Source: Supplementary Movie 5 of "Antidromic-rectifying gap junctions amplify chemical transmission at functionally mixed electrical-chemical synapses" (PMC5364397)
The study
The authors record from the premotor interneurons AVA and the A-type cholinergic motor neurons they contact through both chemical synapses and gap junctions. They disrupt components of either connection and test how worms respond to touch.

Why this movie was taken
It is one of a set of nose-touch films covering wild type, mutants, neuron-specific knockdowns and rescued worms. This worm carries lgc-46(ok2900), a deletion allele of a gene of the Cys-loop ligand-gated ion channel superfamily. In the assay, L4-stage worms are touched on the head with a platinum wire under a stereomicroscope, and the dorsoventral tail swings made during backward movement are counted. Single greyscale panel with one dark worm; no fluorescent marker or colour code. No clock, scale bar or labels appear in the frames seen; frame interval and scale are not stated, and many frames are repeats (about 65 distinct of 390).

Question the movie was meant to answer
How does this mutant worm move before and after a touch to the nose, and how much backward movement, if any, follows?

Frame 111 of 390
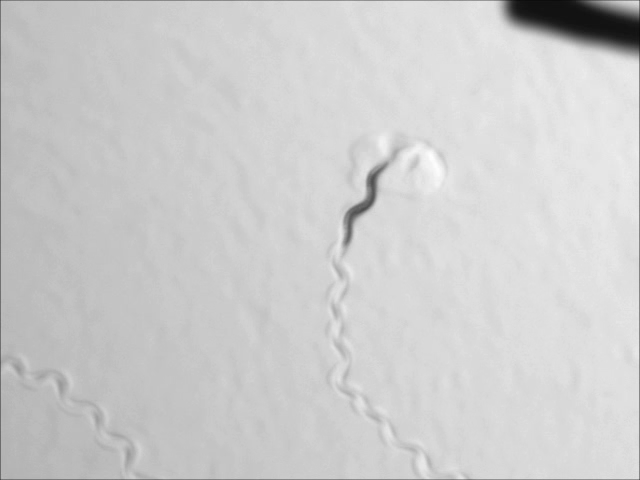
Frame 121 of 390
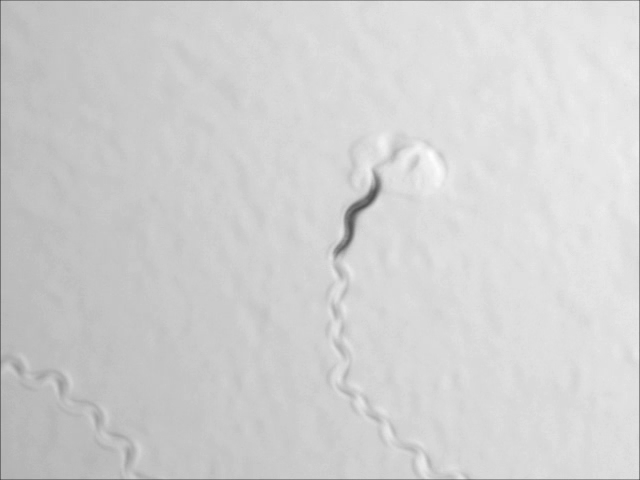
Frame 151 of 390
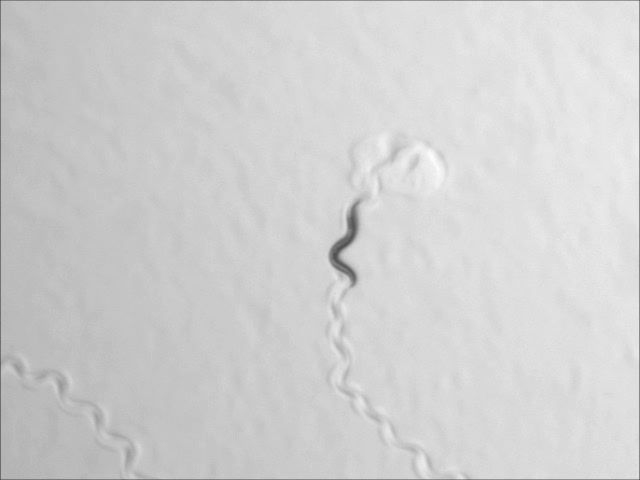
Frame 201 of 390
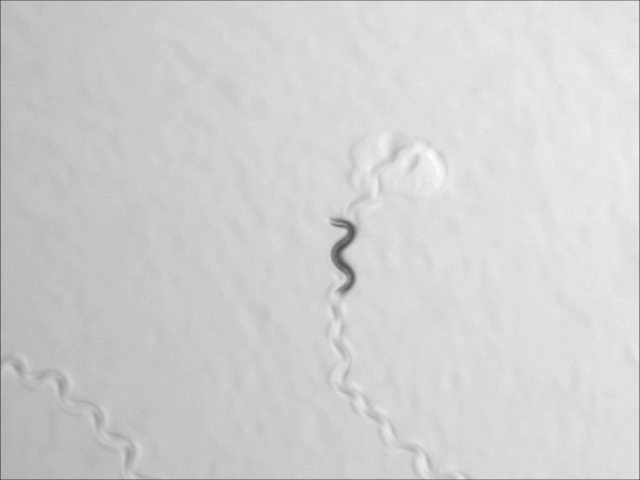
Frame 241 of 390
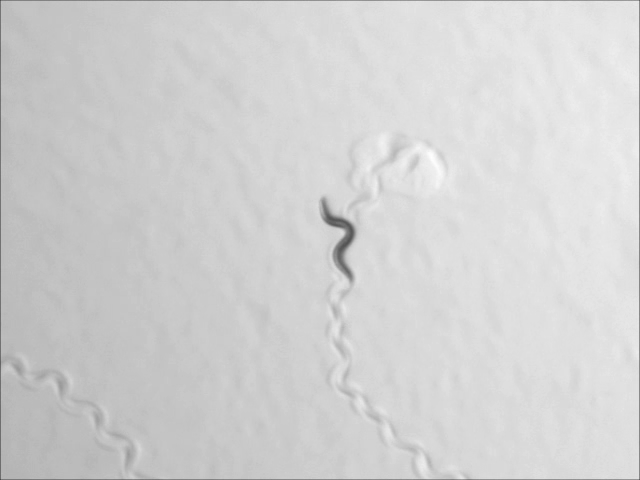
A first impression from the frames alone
The reversal stops abruptly at full bend depth and does not fade out. Seen: the tail moves back by similar steps in each sampled interval from about frame 121 to 171, then hardly moves between 171 and 191. The posterior bends are at their deepest at that point. Inference: if A-type motor neurons or their acetylcholine output were simply running down in this lgc-46 mutant, bends should become shallower and backing should slow first. An abrupt stop with intact bends fits early termination of the backward command better, either through AVA drive ending or through the forward circuit taking over. This would place the short reversal in how long the command state lasts and not in the strength of each tail swing. It is one worm, sampled sparsely in a film with many repeated frames, so a short deceleration could be missed.

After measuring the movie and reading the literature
Backing ends by turning around, not by stopping
The touched mutant worm backs up briefly and then, without its bends flattening, switches straight to crawling forward; but it also backed up more slowly than the normal worms filmed, so the clip does not show that only the duration of backing is changed.

What the claim needs and could not be tested: neural activity in AVA and A-type neurons, full-rate film, and several worms per genotype. The mechanism is therefore undecided.

A worm lacking lgc-46 is touched on the nose, backs up briefly and crawls forward. The first reader saw backing stop suddenly with deep bends, and inferred that the command ends early while motor neurons stay strong.

The film holds one real image per ten file frames. Backward steps are 17, 15, 12, 9, 15, 9 and 4% of body length, then 9 and 8% forward. They were not equal, though the decline is not significant over six points. The travelling bend is steadier (18, 14, 14, 13, 13), then drops to 2 and reverses. The apparent stillness is a small backward step cancelled by a forward one. Posterior bends are near full, slightly past their deepest.

Deep bends at the end are not special to this worm: 5 of 6 worms end backing at or above their own mean bend depth; one rescued worm does not. A direct switch to forward occurs in 3 of 3 lgc-46-deficient worms and 0 of 3 controls, which fold into omega turns. This worm's head swing reached 134 degrees, just under the published 135-degree cut-off for a turn, so the class is borderline. Direct switching is a common ending of touch-evoked reversals, with a pause in 1 of 674 trials, and short reversals usually lack the omega turn.

The inference does not follow. The A-type knockdown worm slowed from 19 to 4% per image with bends still deep, so bend depth does not report output. All three deficient worms also backed more slowly (8-13%) than all three controls (18-21%). Against that, body size and plates differ, each genotype is one worm, and the first step after touch was as large as in controls, though badly measured. In favour of the reader, the ok2949 worm kept its speed until the flip. Wild type also slows before its turn.

The source paper reports fewer tail swings, n=100 per group (Fig. 8a), weaker slow currents in an A-type neuron (Fig. 4), and suggests that electrical amplification prolongs the escape. Speed and ending were not found there or in the supplementary legends. By inference from its model, weak drive could itself shorten the command, so duration and strength are linked. Another study of the same alleles makes LGC-46 a presynaptic anion channel and calls null locomotion normal.

Verdict: observation partly right, inference unsupported, ending already known; slower backing is only a lead.

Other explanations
Tests not possible here: AVA and A-type activity together, full frame rate, and many worms per genotype. Without them no mechanism can be decided.
1. Command ends early, A-type output intact (first reader; 10-15% as sole account). For: deep bends and steady wave until the flip; ok2949 path speed does not decline significantly (slope -0.28, p 0.62). Against: backing is slower throughout the measured window, and bend depth does not track speed: RNAi worm slows from 19 to 4% per image with posterior curvature 6-7.6 late on; rho speed/bend -0.40 to 0.01, none significant.
2. Run-down of A-type output (15-20%). For: ok2900 path speed drifts down, RNAi fades (rho -0.75). Against: ok2900 wave steady until one image before. WT slows too (22.0 to 11.5), so slowing is not mutant-specific.
3. Sampling/cancellation artefact. True of the 'standstill'; it cannot make the flip, but hides any deceleration under two images.
4. Batch, size or touch strength behind the speed gap. Deficient worms image larger (98-106 against 87-91 px); pixels per image still differ (8-14 against 16-18). Against a speed deficit: the first step after touch is 17, 20 and 33% in deficient worms, as large as in controls (14-26%), though those steps fit poorly or include the poke. Frame interval is not stated.

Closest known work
Nearest: PMC7338056 (opened): reversals end directly in forward movement or in a turn, with pauses almost absent. Same kind of ending; no lgc-46 seen in the passages read. Nothing about the ending is left as new except that it is seen in 3 lgc-46-deficient worms.
PMC3614513 (opened): short reversals rarely end in omega turns; same split.
PMC5780044 (opened): A-type oscillation or AVA input alters reversal propensity, velocity and duration together.
PMC5965667 (opened): longer, higher AVA calcium with longer reversals.
PMC5102579 (opened): same alleles, LGC-46 as presynaptic anion channel, null locomotion normal; touch-evoked backing not found in the passages read. This leaves backing speed as the only possible new item.
PMC8932558 (opened): backward velocity after tap in other genotypes.

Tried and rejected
Standstill at 171-191: opposite steps cancel. Bend depth as gauge of A-type output: the fading RNAi worm keeps deep bends. My first draft said bends were full at the stop in 5 of 5 other movies; recounted as 4 of 5. Head-tail angle as an omega test: unreliable in the controls, whose skeletons fold (max 75 in one clear omega turn), so skeleton length was used. Steps during and after omega turns were discarded (labels can swap). Half-body wave shifts saturate at 15 in fast worms, used only around flips. Movies 3, 9, 10 not opened (five-movie limit). A check failed on a print format; rerun as 38.

